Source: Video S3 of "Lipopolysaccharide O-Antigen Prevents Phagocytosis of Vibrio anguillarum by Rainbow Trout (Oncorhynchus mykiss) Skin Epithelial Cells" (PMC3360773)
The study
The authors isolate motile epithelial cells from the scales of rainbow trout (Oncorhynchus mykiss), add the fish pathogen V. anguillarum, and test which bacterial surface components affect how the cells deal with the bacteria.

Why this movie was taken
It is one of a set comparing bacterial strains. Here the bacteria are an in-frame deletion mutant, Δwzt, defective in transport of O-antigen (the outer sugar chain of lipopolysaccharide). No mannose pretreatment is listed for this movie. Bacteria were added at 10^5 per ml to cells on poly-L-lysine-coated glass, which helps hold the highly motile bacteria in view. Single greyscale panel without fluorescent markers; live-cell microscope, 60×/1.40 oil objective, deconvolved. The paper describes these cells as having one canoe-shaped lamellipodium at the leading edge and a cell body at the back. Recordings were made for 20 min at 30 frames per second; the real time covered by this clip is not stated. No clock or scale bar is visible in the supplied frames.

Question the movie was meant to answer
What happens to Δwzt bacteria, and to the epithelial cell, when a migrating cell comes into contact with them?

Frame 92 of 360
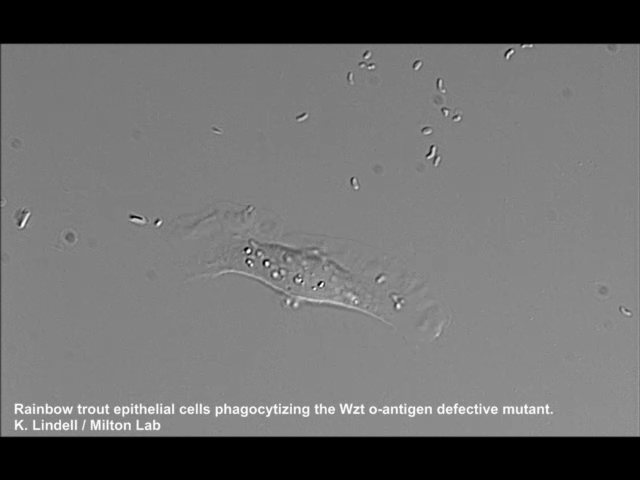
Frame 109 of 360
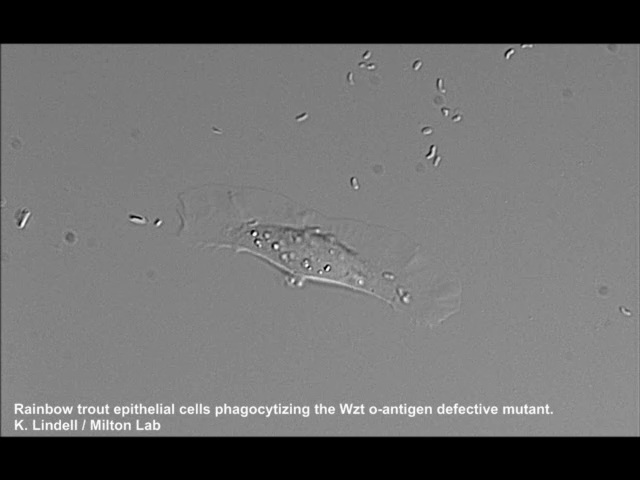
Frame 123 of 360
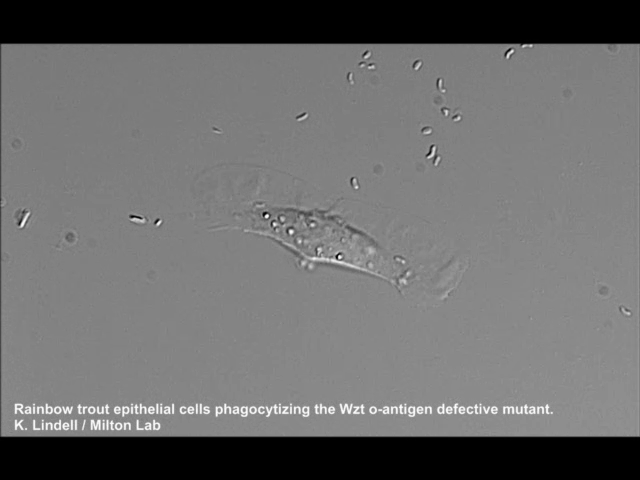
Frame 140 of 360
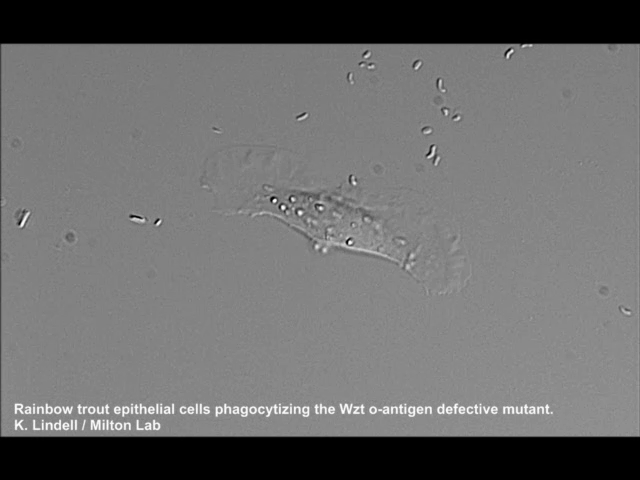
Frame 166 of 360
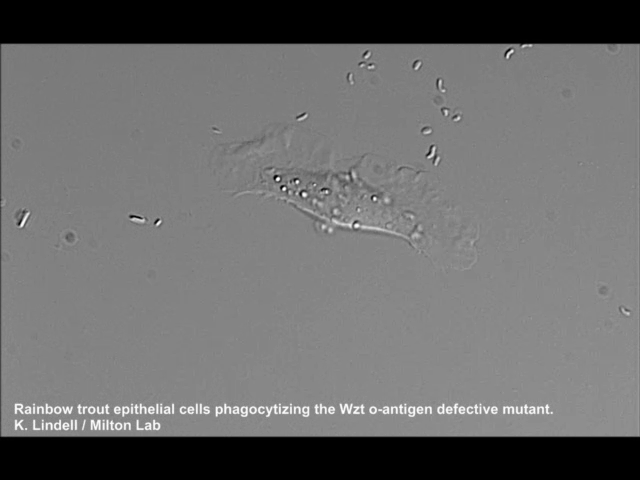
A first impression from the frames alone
Captured bacteria may be routed around the ends of the cell body to the trailing margin. Seen: a far-flank cluster collects at the tapering body end by about frames 92-140 and is still near that rear corner around frame 205. A second group of rear bulges appears near that corner by about frame 245 and lies closer to the original bulges by frame 283. On the other side, the near-flank rod swings around the body tip onto the rear margin and can no longer be separated from it. Inference: the new bulges may include the earlier cluster, and the bulges present at frame 1 may be cargo from earlier encounters. Capture would then include surface clearance to the rear, like capping, as an alternative to phagocytosis. Continuity between cluster and bulges is not proven.

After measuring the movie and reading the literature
Captured bacteria may slide along cell's rear edge
In one fish skin cell, a captured clump of bacteria collects at one end of the cell body, and bumps that appear at that corner then slide along the rear edge towards older bumps, though the movie cannot prove that the bumps contain those bacteria or lie outside the cell.

What the claim needs and lacks comes first. The identity of bacteria and bumps was tested by tracking both ways and did not close. Whether the cargo is outside the cell, and whether uninfected cells make the same bumps, cannot be tested here. None of five other opened movies repeats the full sequence.

A migrating trout skin cell sweeps up bacteria lacking O-antigen. The paper says such bacteria ride along the lamellipodium to the cell body and are taken in. The first reader asked whether some are passed round the ends of the body to the trailing edge.

The described sequence is present in this one cell. Measured from older bumps on the rear margin, the far-flank cluster goes from 105 px away at frame 104 to 58 px at 200, reaching the tapered rear corner. Part of this may be change in body shape. A pair of bumps then emerges there at about frames 239-246 and slides along the margin, 48 to 5 px by frame 300. Against one neighbouring vesicle the shift is about 36 px, so narrowing of the body does not account for it. On the other side one rod rounds the tip, lies on the rear margin and fades into it by about frame 272. Stuck bacteria drift less than 1 px.

Identity is the weak link. The kymograph streak is almost continuous, but at frames 205-240 the cluster dims beside two retraction fibres, and twin bumps appear where the fibres were. The tracks stay about one bacterial length apart, then the forward one settles on a spot inside the body. The bumps may be recoiled membrane; I put bacteria in them at about 0.5.

One object of bacterial size is left under the retreating edge at frame 292, tethered by a fibre, at a place empty in frames 1-200. It may be a bacterium or a membrane remnant.

S5 shows granules at the same kind of corner. S4 shows no travelling bumps, nor do S1, S6 and S7 in sampled frames, although S6 and S7 cells differ in shape.

Figure 1 follows a bacterium to the rear corner, but its last panel may disagree with my trace. Figure 4 places bacteria at the body, with antibody added after permeabilisation. Figure 5 was read only as legend and text. The nearest paper opened is the source itself; what remains new is the rear path in one cell, cause and mechanism untested. Staining before permeabilisation, fluorescent bacteria with a membrane dye, and uninfected cells would decide it.

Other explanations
1. Recoiled retraction fibres or membrane form the bumps while the bacteria stay in the body at the corner. For: two fibres precede two bumps at the same place; the backward track passes through the fibre base; the forward track ends on a spot inside the body. Against: the streak is nearly continuous, and cluster and bumps look alike. About 0.4; the movement along the margin would remain real. 2. Ordinary phagocytosis, with phagosomes pressed against the rear membrane; compatible with the main explanation. Figure 4 puts bacteria at the body, Figure 5's legend scores 'contained' bacteria after 3 h. That the cargo is already internal: about 0.5, untestable here. 3. Narrowing or turning of the body: may explain much of the first leg, which has no vesicle control; about 0.1 for the second leg, controlled by only one vesicle. 4. Stage drift, splice or repeated frames: rejected for frames 92-318.

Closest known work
Nearest opened: PMC3360773 (source; opened). Same: this movie, attachment, lamellipodial transport to the body, uptake. Left over: the path around the body ends, bumps sliding along the rear margin, and one object left behind. PMC12462119 (opened, keyword passages): salmon keratocytes internalise bacteria in 3-6 h; passages seen give no rear path. Not opened, search openings only, so leads and not tests: PMC5299216 (bead on fibroblast lamellipodium moves rearward with actin); PMC6050267 (keratocyte stress fibres roll across the direction of travel); PMC12748573 (volumetric imaging of bacterial internalisation by salmon keratocytes); PMC3791455 (macrophages lift surface-bound E. coli).

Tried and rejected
Drift and splicing as the cause. Body narrowing for the second leg (one vesicle). A closed two-way track was attempted and failed, so identity is not claimed. The four-lobed object at frames 358-360 as released cargo: set aside, because it appears in one step across a discontinuity after the cell has left view. Five searches returned no report of rear-margin movement of bacteria on keratocytes; weak evidence of absence. Not run because the 40 calls are used: S2, Figure 5 image, automatic bump counts in the control movies, registration of Figure 1 to the movie.

